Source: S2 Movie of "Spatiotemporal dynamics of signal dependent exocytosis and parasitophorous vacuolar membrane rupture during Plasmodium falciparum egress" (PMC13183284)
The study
The authors film live Plasmodium falciparum in human red blood cells late in the blood-stage cycle, using fluorescent reporters for secretory vesicles called exonemes and for the parasitophorous vacuolar membrane (PVM), which encloses the parasites inside the red cell.

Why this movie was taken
Synchronized schizonts (multi-nucleate late stages that form daughter merozoites) were held from 44 h post-invasion for 4 h in compound 1 (C1), a reversible inhibitor of protein kinase G, then washed and filmed without C1; a companion movie keeps C1 on. Left panel: transmitted light (DIC). Right panel: merge of two fluorescence channels. Magenta is EXP2-mRuby3, marking the PVM. Gray/white is the exoneme protease plasmepsin X fused to superecliptic pHluorin (PMX-SEP), a pH-sensitive GFP that is dark in acidic compartments (below about pH 6) and bright at neutral pH. Live imaging at 37 °C, about 30 s per frame, 30 min; the clock is printed top right, and the white line above it appears to be a progress bar. Scale bar 5 µm.

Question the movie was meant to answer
Once C1 is removed, what happens over 30 min to the parasites, the PVM signal and the PMX-SEP signal, and when?

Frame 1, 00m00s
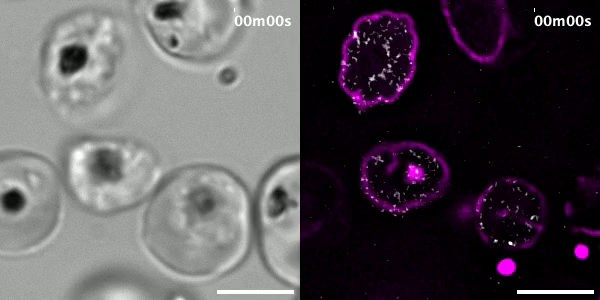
Each infected red cell here is a nested compartment: the PVM encloses a schizont inside the host cell, and merozoites form around a shared residual body holding hemozoin, the dark pigment seen in DIC. Work elsewhere shows that, at the end of the cycle, cGMP activates protein kinase G, which drives calcium release and exoneme discharge. PMX matures the protease SUB1, and discharged SUB1 acts in the vacuole, so the PVM breaks before the red cell membrane opens and merozoites escape. C1 stalls this pathway at PKG, keeping SUB1 inside exonemes, and in earlier work about 85% of stalled schizonts egressed within 30 min of washout (PMC3649973).

At the start of filming the parasites are still contained, but exoneme secretion has probably begun. EXP2 outlines essentially continuous PVMs around three PMX-SEP-positive schizonts, lobed in the uppermost one and fitting closely around its contents. The lower one sits within a wider, rounded red cell. PMX-SEP already shines as many small puncta inside each PVM, whereas schizonts kept in C1 in the companion movie show only sparse, faint specks. The puncta therefore most likely mark exonemes that have fused with the merozoite surface, or at least lost their acidity, since washout; pHluorin alone cannot separate the two. The signal does not spread as a glow, so released cargo probably stays at its fusion sites or in narrow clefts. Neighbouring infected cells with little or no PMX-SEP may be younger and not yet secreting, or lie out of focus.

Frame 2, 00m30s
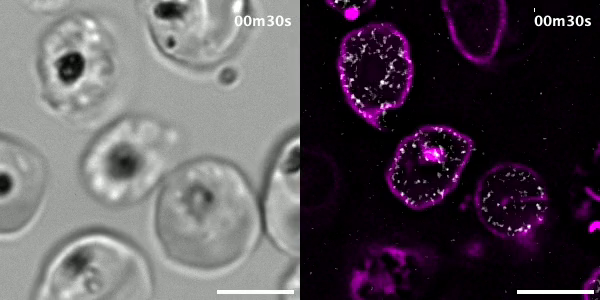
Exoneme secretion is probably continuing while the parasites stay enclosed. Thirty seconds on, PMX-SEP puncta cover about one and a half to two times as much of each of the three schizonts, still as separate spots with no diffuse glow. If each punctum is an exoneme that has met neutral fluid, PKG is already recovering from C1. EXP2 still traces essentially unbroken PVMs, so secretion has not yet led to membrane rupture.

The cells have shifted and turned, and the focal plane differs, so part of this increase may be a better section; EXP2 in the lower schizont brightened too. The middle schizont now shows a more angular PVM without its inward fold, with many puncta just beneath it, and the uppermost PVM looks smoother, with a tapered end. I would read these as new cross-sections rather than swelling or exonemes moving outward. The lobing I noted earlier may therefore depend on the section.

EXP2-mRuby3 signal persists near the pigment in the middle schizont, possibly reporter taken up with haemoglobin into the digestive vacuole, or folded PVM.

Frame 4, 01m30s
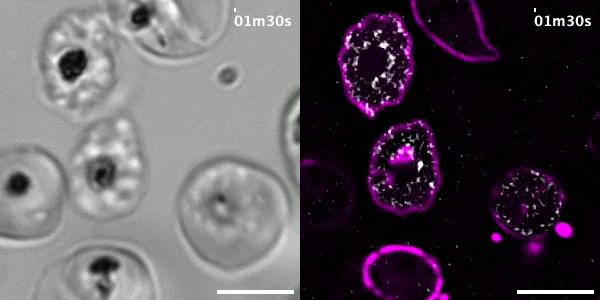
The schizonts are still held before egress, but their secretory output keeps building: 90 seconds into filming, PMX-SEP puncta are more abundant in the upper two schizonts and slightly more so in the lower one, while EXP2 is no brighter and shows no lasting break in any PVM. Renewed PKG activity probably has a visible output already, as exonemes fuse or neutralise one by one rather than in a single burst.

The upper two PVMs now look more scalloped, with the middle one again folded inward on one side. The membrane probably drapes closely over the forming merozoites, and as these cells are still turning, I would not call this remodelling. Larger PMX-SEP spots have appeared in the middle schizont and around the pigment of the uppermost one. They could be several exonemes opening close together, though overlapping vesicles in a new section would look the same.

The neighbour below the middle schizont has come into focus, with a strong, smooth EXP2 rim but almost no PMX-SEP. That favours a younger parasite that is not yet secreting, or one expressing little reporter, over poor focus.

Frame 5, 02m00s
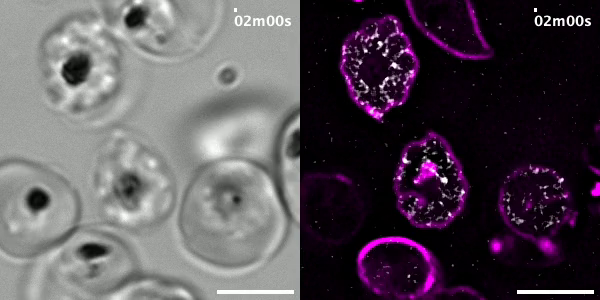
The schizonts are still enclosed and still secreting two minutes into filming. PMX-SEP stays in discrete puncta and short strings in all three, edging up again, with no diffuse glow filling the vacuole, and EXP2 still outlines the PVMs without a lasting gap. Secretion has therefore not yet brought membrane rupture.

The middle schizont has drifted but keeps its internal layout. The large PMX-SEP spot still sits beside the EXP2-positive mass near the pigment, and the PVM still folds inward on the same side. That makes the fold more likely a real infolding, probably between groups of forming merozoites, than the section effect I suggested earlier. The spot's persistence suggests a lasting cluster of opened exonemes, or cargo held where it was released, rather than a brief flash. Another large spot near the PVM could be the same kind of cluster brought into focus.

The strongly EXP2-positive neighbour now shows a few faint PMX-SEP puncta, so it does make some reporter. Its sparse signal resembles schizonts kept in C1, consistent with a parasite not yet secreting, or a weak expressor.

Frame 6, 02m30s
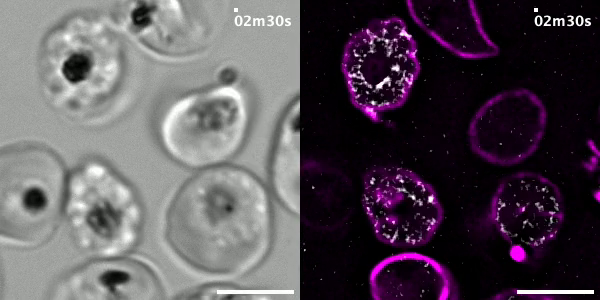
The schizonts are still contained while exoneme secretion goes on unevenly between them. PMX-SEP stays punctate in all three, with no diffuse signal filling the vacuole. In the uppermost schizont, signal has risen further and brighter strings now gather around the pigment. Opened exonemes, or cargo they have released, probably line the clefts where merozoites face the residual body, though a new section may sharpen the pattern.

The middle schizont has moved and turned. Its EXP2 is faint and blurred along one shoulder, probably where the PVM is cut obliquely rather than broken, because the puncta stay confined there. Two internal EXP2 patches persist near the pigment, though the infolding is no longer clear.

Beside the lower schizont, a round EXP2-positive body lies against the PVM but inside the host cell. It is probably a PVM extension into the red cell cytoplasm, like the tubulovesicular network described elsewhere; the uppermost schizont's EXP2 tail may be similar.

Another infected cell has settled into focus with a smooth EXP2 rim and almost no PMX-SEP, again consistent with a younger or weakly expressing parasite.

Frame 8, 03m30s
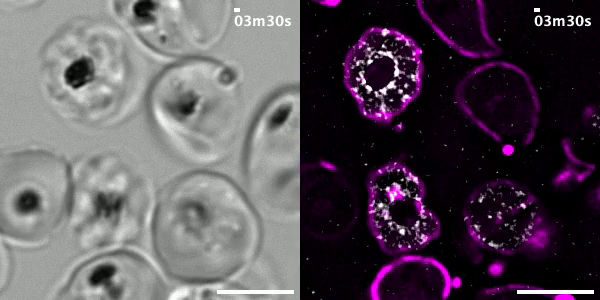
All three schizonts have stepped up exoneme secretion over the past three minutes, the upper two most. Since 00m30s PMX-SEP signal has more than doubled in the uppermost and middle schizonts and risen by about half in the lower one, while their EXP2 changed little. A shared rise after washout is what recovering PKG should produce, although a small rise in background specks and better centring may contribute. In the uppermost, PMX-SEP has gathered into a nearly closed ring around the pigment, with larger, brighter spots further out; the middle one also shows brighter spots around its pigment. Exonemes may be opening into the narrow spaces where merozoites face the residual body, and the dark gaps between spots show that cargo stays local.

EXP2 still encloses all three, so PVM rupture has not begun. The middle schizont's infolding has returned beside the pigment, supporting a real fold that was lost from view when the cell turned.

Round EXP2 bodies now also lie beside two weakly PMX-SEP-positive neighbours. These are probably PVM extensions rather than an egress step, since they occur with almost no exoneme secretion. The gap in one neighbour's rim next to such a body could be an out-of-plane neck.

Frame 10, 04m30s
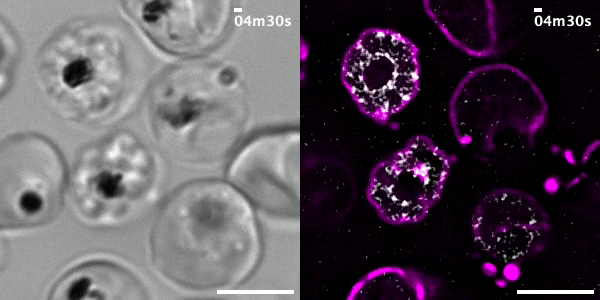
PVM rupture is not visible, and the uppermost schizont's secretion is at its strongest so far. Its PMX-SEP ring around the pigment has persisted for a minute and brightened slightly, so a chance section is less likely. Opened exonemes, or the cargo they have released, probably lie where merozoites face the residual body. The spaces between puncta stay dark, so PMX-SEP has not spread through the vacuole.

The middle schizont has turned again, carrying its EXP2-positive mass and bright PMX-SEP with it. Sharper rounded units around a compact pigment in DIC are probably merozoites brought into focus.

In the lower schizont, an EXP2 line crosses the interior, with puncta densest on one side. This could be a deep PVM fold, or the boundary between two parasites sharing the red cell. Round EXP2 bodies beside it remain within that host cell.

The weakly labelled neighbour's rim now curves inward at its gap, so a deep infolding fits better than the neck I suggested.

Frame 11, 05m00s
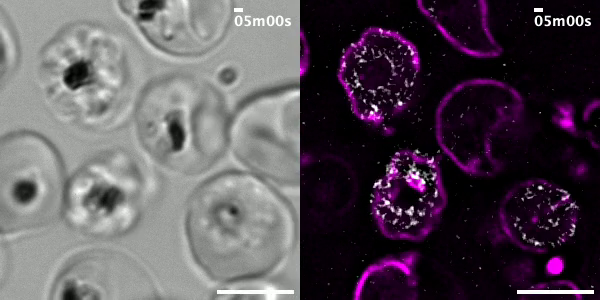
The schizonts remain enclosed by their PVMs, and the uppermost one has changed section. Its PMX-SEP ring around the pigment has broken into smaller, dimmer puncta, with the signal more than halved in 30 seconds, but its EXP2 fell by about a third over the same step and part of its rim was lost, while the other two schizonts kept theirs. A turn or shift in section of this one cell explains that better than sudden loss of secreted cargo.

The middle schizont keeps its bright PMX-SEP beside the EXP2-positive mass. Some puncta sit just outside its PVM outline, but this is probably cell movement between the two channel exposures rather than escape, because EXP2 still encloses the parasite.

As the lower schizont turns, its EXP2 rim becomes rounder and the internal line shrinks to a short inward spur, with puncta on both sides. That favours a PVM fold over the boundary between two parasites. The weakly labelled neighbour's inward curve now forms a longer EXP2 sheet, again supporting deep infolding without rupture.

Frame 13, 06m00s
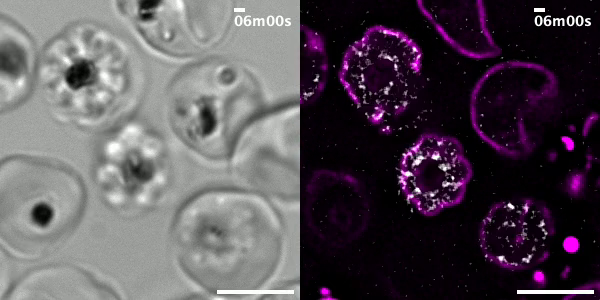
The middle schizont proves to be fully or nearly fully segmented, and its secreting merozoites are still enclosed. After turning and settling into focus, it shows rounded merozoites as petals around the pigment-bearing residual body in DIC, and its EXP2 outline bulges around the outer petals. This strengthens the idea that the PVM drapes over individual merozoites. The brightest PMX-SEP clusters lie on the petals' inner side, facing the residual body, with finer puncta further out. Exonemes opening into the narrow clefts there could give this pattern, with released cargo staying where it emerged, since no diffuse signal fills the vacuole. The internal EXP2 mass has turned out of view.

The uppermost schizont also shows sharper merozoites, while its PMX-SEP is still sparser than at its peak and its lower EXP2 rim faint, with some puncta beyond it. The rim was already weak there, so an oblique section and cell movement remain likelier than rupture.

In the lower schizont, the EXP2 spur again reaches deep inside, lined by puncta, so a boundary between two parasites remains possible.

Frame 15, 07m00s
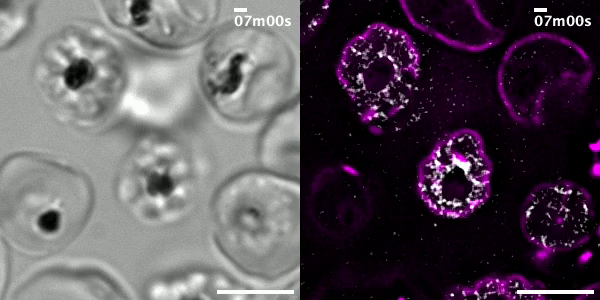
The middle schizont now gives its strongest secretion signal so far. Over this minute its PMX-SEP rose by more than half, and around its residual body it thickened from separate clusters into a nearly joined band, with one intense patch against the EXP2-positive mass, which has turned back into view. More exonemes are probably opening into the clefts between merozoites and the residual body. However, this patch and mass have appeared together before, so rotation explains part of the change. The merozoite interiors stay dark, no diffuse signal fills the vacuole, and EXP2 remains continuous around a new bulge that probably covers one or more outer merozoites, so the PVM is intact.

In the uppermost schizont, puncta have stayed beyond the faint lower EXP2 rim throughout, so cell movement alone is a weaker explanation than I suggested; an obliquely cut or weakly labelled PVM remains likelier than rupture. The lower schizont is still finely punctate, and its spur has faded as it turned, again favouring a fold. Another PMX-SEP-positive schizont, apparently segmented, is entering view below.

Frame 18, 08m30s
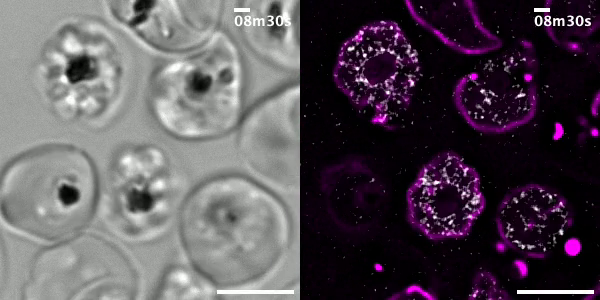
The schizonts are still enclosed, with secretion sites still lit. The middle one's intense PMX-SEP patch stayed beside the EXP2-positive mass until 7m30s, then both left the section by 8m00s as the cell turned. By 8m30s PMX-SEP is spread through many separate puncta and its total is about half the 7m00s peak, with no diffuse vacuolar signal and an unbroken, scalloped EXP2 outline. Rotation explains the loss of the patch better than sudden loss of cargo, so the peak at 7m00s owed much to section.

In the uppermost schizont, PMX-SEP has been recovering, and EXP2 now narrows to a tail around most of the puncta, supporting an oblique section over rupture. The lower schizont's EXP2 spur and small central EXP2 spot have returned together, so both are probably lasting structures, likely a PVM fold and material near the pigment.

Another PMX-SEP-positive parasite has settled into focus, less clearly segmented and with a broad gap in its EXP2 rim. Its puncta show that it too is secreting. They remain discrete and its red cell is intact, so infolding or oblique sectioning is likelier than rupture, though the gap deserves watching.

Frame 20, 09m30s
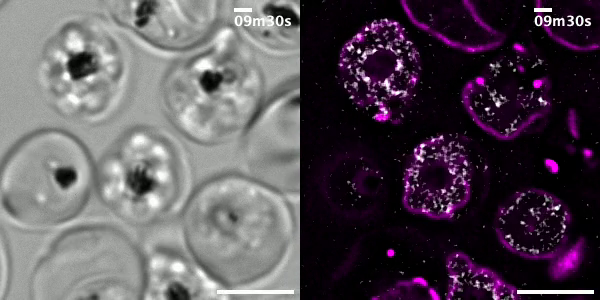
The schizonts remain enclosed, and secretion is again strong in the uppermost one. Its PMX-SEP has climbed back close to its earlier peak, with dense puncta throughout, while its EXP2 is nearly as strong as 30 seconds earlier, so its PVM shows no clear weakening. The middle schizont differs: its EXP2 is weak along the upper and outer side, though clear below. An oblique section is at least as likely as local PVM weakening after one frame. A dim outer EXP2 arc beside it, following the outer edge of the host cell in DIC, may be membrane lifting away or a faint label on the host cell edge.

The lower schizont's spur has disappeared again, while its PVM stays round. Its EXP2 bodies shift and change shape within the red cell, so they are mobile, deformable membrane rather than fixed buds.

The neighbour's rim gap persists, flanked by the same two EXP2 spots even as its red cell rounds up, favouring a stable fold or opening over fresh rupture.

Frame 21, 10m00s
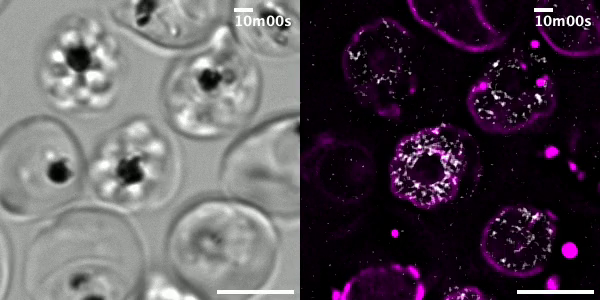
The uppermost schizont's PVM has probably just opened. Within 30 seconds its EXP2 lost about three quarters of its intensity and became a weak, broad, incomplete rim, and its dense PMX-SEP puncta fell to a sparse few. A shift of focus is unlikely, because over the same step the middle schizont brightened and the gap-rimmed neighbour was unchanged. Elsewhere, PVM rupture is likewise marked by a rapid EXP2 drop with a breach in the rim (PMC11731718). PMX-SEP already released into the vacuole would then disperse into the host cytoplasm, which explains the loss of puncta better than a first discharge of exonemes now. In DIC the merozoites are sharper yet still clustered around the pigment within the host outline, so the red cell membrane still holds them.

The middle schizont still has bright PMX-SEP crowded around the residual body. Its outer EXP2 arc persists and appears to join the upper rim, leaving a dark gap beside the merozoites. A PVM lifting away locally is therefore more plausible than one frame suggested, though the arc also lies near the host cell edge.

The lower schizont remains finely punctate inside its PVM, and its short spur has returned.

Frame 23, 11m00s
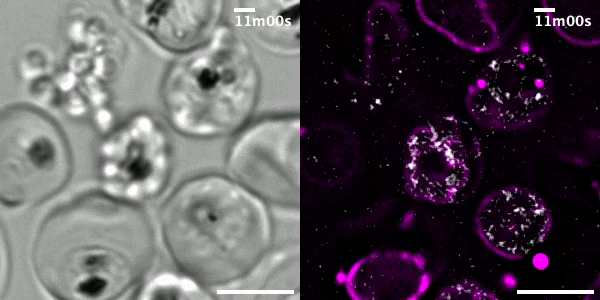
The uppermost schizont has egressed, the first release about 10.5 minutes into filming. At 10m00s its merozoites still ringed the pigment; by 10m30s the rosette had burst open with some merozoites pushed outward, and by 11m00s they lie scattered and the pigment has left the focal plane. Both enclosing membranes must therefore have opened, in order: EXP2 had already collapsed at 10m00s, with the merozoites still held, so the red cell membrane gave way within about a minute of the PVM. That is quick beside the roughly six minutes averaged elsewhere (PMC11731718). EXP2 persists as a faint, elongated, folded sheet, probably collapsed PVM left behind. PMX-SEP stays low, as expected if cargo released into the vacuole has been diluted; a few bright puncta remain among the merozoites, so some cargo stays attached or enclosed.

The middle schizont may be next: its merozoites now line the periphery in a tighter host outline, with PMX-SEP puncta beyond its weak upper EXP2 rim. It remains enclosed. The lower schizont is still punctate within its PVM, so release is not simultaneous.

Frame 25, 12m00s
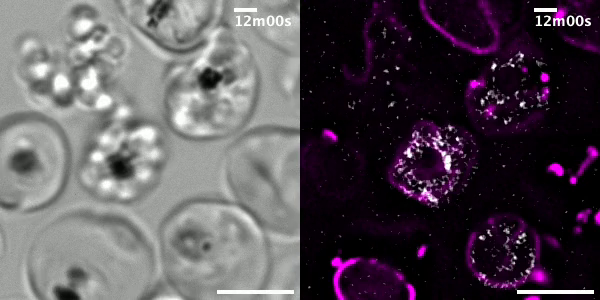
The middle schizont looks closer to egress but is still enclosed. Over this minute its compact, angular host cell has rounded out, and its merozoites have spread into a wider ring around the pigment. EXP2 is weak along the side of the earlier outer arc, where PMX-SEP puncta now reach almost to the host cell edge. The PVM has probably loosened or opened there, letting merozoites settle against the red cell membrane, although rotation contributes. Its PMX-SEP is still bright, so secreted cargo has not yet dispersed as it did in the uppermost schizont.

The released merozoites loosen but stay near one another, some in a chain touching the middle schizont, so they probably adhere to each other or to leftover membrane; no invasion is visible. Their brightest PMX-SEP puncta persisted to 11m30s and were dim by 12m00s, through dilution, bleaching or loss of focus. The EXP2 sheet has straightened into a hooked strand, supporting discarded PVM.

The lower schizont and the gap-rimmed neighbour remain punctate and contained.

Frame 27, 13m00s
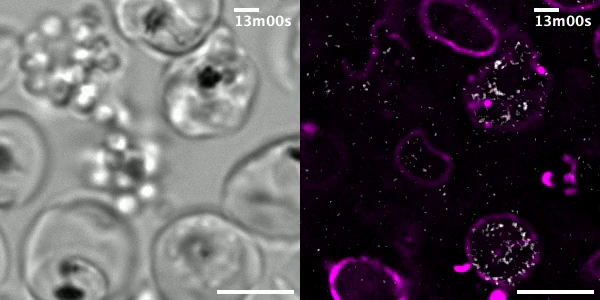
The middle schizont has now egressed, about two and a half minutes after the first. At 12m30s its merozoites still ringed the pigment, but EXP2 had lost about nine tenths of its intensity and changed from an angular outline to a smoother arc, absent on the outer side, where merozoites and bright PMX-SEP puncta lay beyond it. The PVM had therefore opened on one side before the red cell membrane gave way. By 13m00s the host outline is gone and the merozoites are dispersing. The EXP2 contour left behind is smaller and folded inward, likely collapsed PVM that need not still enclose parasites.

PMX-SEP fell in step, more than halving by 12m30s to fewer bright puncta, then dropping to sparse, dim specks. The lower and gap-rimmed schizonts did not dim at 12m30s, so focus alone does not explain this; secreted cargo was probably diluted as the compartments opened, and scattering of merozoites out of focus must contribute at 13m00s.

The first brood remains loosely clustered. The lower schizont and gap-rimmed neighbour still hold abundant puncta inside intact red cells, so each cell follows its own timing.

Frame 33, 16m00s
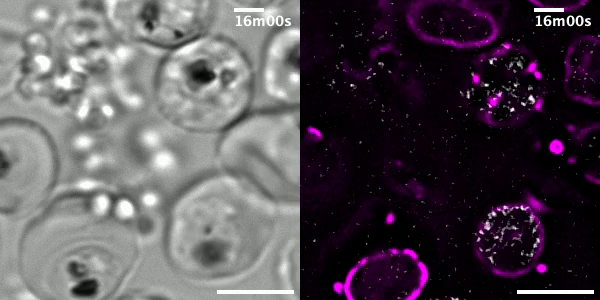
The middle schizont's brood has finished dispersing, and its empty PVM is breaking down. Merozoites spread from the burst rosette within a minute, and several now rest along the rim of the infected red cell below. The contact has lasted about two minutes, probably as adhesion, with no invasion visible. The abandoned EXP2 contour shrinks, reappears as a curled sheet at 15m00s, then is reduced to faint scraps, as expected of an open membrane that curls and fragments, though some may have drifted out of focus.

The first brood remains clumped near its EXP2 strand and still carries PMX-SEP puncta, so their dimming at 12m00s was partly focus; some cargo was retained.

The gap-rimmed schizont deserves watching: its lobed host cell has become smoothly round by 16m00s, and its EXP2 is patchy, with puncta beyond the rim. Host rounding precedes rupture in other egress movies, but rotation could also contribute. Its cargo stays punctate, as does that of the lower schizont, whose PVM is continuous.

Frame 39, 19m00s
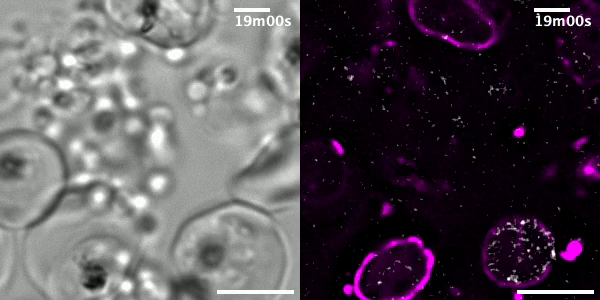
The gap-rimmed schizont has egressed, the third to do so and about five minutes after the second. Its red cell stayed round from 16m00s to 17m30s, with the pigment barely turning, so the rounding was probably genuine preparation for rupture. Meanwhile EXP2 remained a faint, patchy haze with bright spots at its edge, and puncta lay beyond it, so the PVM may already have been open. PMX-SEP fell by about a third between 16m30s and 17m30s while total EXP2 held steady, which suggests that secreted cargo was dispersing before the last membrane broke, though focus may contribute. At 18m00s the round host outline had collapsed into a folded remnant and most EXP2 was gone, so rupture took less than 30 seconds. By 19m00s only small remnants and scattered PMX-SEP specks remain there, with most merozoites probably carried out of focus.

The lower schizont still carries abundant puncta within a rounded EXP2 outline and an intact red cell, so it is secreting but has not begun to open its membranes. Earlier merozoites still rest against the infected cell beside it, with no invasion visible.

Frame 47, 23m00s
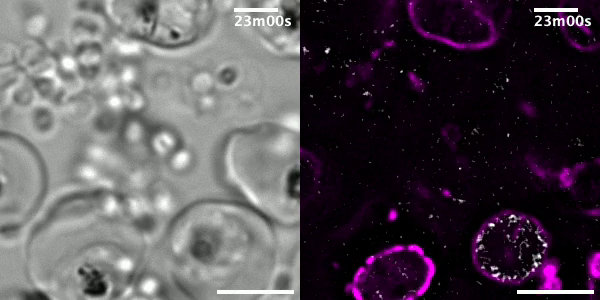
The lower schizont is still enclosed at 23 minutes, when three others have already gone, although it has been secreting throughout. Its PMX-SEP is somewhat brighter than a few minutes ago and its puncta look coarser, clustering mostly just beneath the PVM, while the interior stays dark between them and EXP2 remains continuous. More exonemes may have opened and their cargo gathered along the vacuolar edge, but EXP2 has brightened too, so a better-centred section contributes. Exoneme secretion can therefore precede membrane opening by more than 20 minutes, which makes it necessary preparation rather than an immediate trigger. The EXP2 spur has kept reappearing as the cell turns, strengthening the case for a lasting PVM fold. Its red cell has lost its angular outline and rounded up, but rounding without PVM breakdown is weak evidence of imminent rupture. With no clear merozoite rosette in DIC, it may simply have been less mature at washout.

The weakly labelled neighbour's EXP2 rim looks more beaded, perhaps reflecting patchy EXP2 or small folds. Its pigment crystals keep rearranging, as expected in an open digestive vacuole of a younger parasite.

Merozoites remain clustered or resting near infected cells minutes after release, with no invasion visible; elsewhere, invasive capacity declines within minutes.

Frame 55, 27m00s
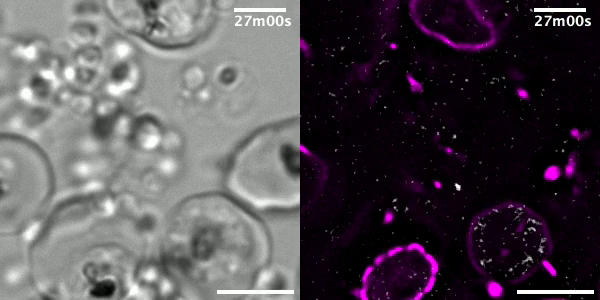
The lower schizont has probably just entered egress, about 27 minutes into filming. Its PMX-SEP puncta stayed abundant inside a snug EXP2 rim until 26m30s; within 30 seconds both PMX-SEP and EXP2 roughly halved, the PVM widened from about 4.8 to 5.4 µm across, and a dark gap opened between it and many of the remaining puncta. Because those puncta had already reported secretion for many minutes, this step is better read as PVM loosening and expansion than as exoneme discharge; it may thin the EXP2 label and dilute cargo already released into the vacuole. Its internal EXP2 spot and spur remain in view and the neighbour's rim stays bright, so a focus shift alone is less likely, though this is one frame. The PVM and red cell still enclose the parasite.

If the change holds, this schizont was slow rather than incompetent, which weakens my suggestion that it was too immature. Its external EXP2 bodies kept moving and reshaping beforehand, so they do not mark this step. Released merozoites remain scattered, with no invasion visible.

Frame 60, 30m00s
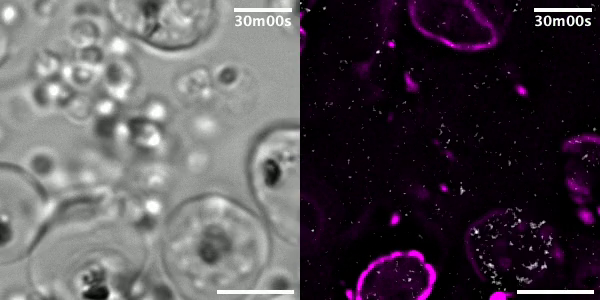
The lower schizont has gone beyond PVM loosening: its PVM now appears open while the red cell is still intact. EXP2 still ringed most of the parasite at 27m30s, faded on one side at 28m00s, and by 28m30s was missing from much of that side and the base. At 30m00s only a faint arc remains opposite, with PMX-SEP puncta well beyond the old outline, near the red cell edge. The younger neighbour's rim stays bright, so focus alone is unlikely. Opening from one side matches the single-site PVM rupture seen in faster recordings from this study. The parasite mass has probably expanded into the host cytoplasm; DIC shows rounder units, probably merozoites, filling a rounder host cell.

This is the movie's clearest view of the inside-out order: at least a minute and a half after the PVM breach, the red cell membrane still holds, well within the roughly six minutes averaged elsewhere (PMC11731718). PMX-SEP has stayed near half its level before 27m00s, so that drop was lasting. The remaining puncta are coarse and abundant, so much secreted cargo stays local, perhaps bound to merozoites, even without an intact PVM around it.

Filming ends before rupture, with three schizonts egressed and this one part-way; no invasion is visible.

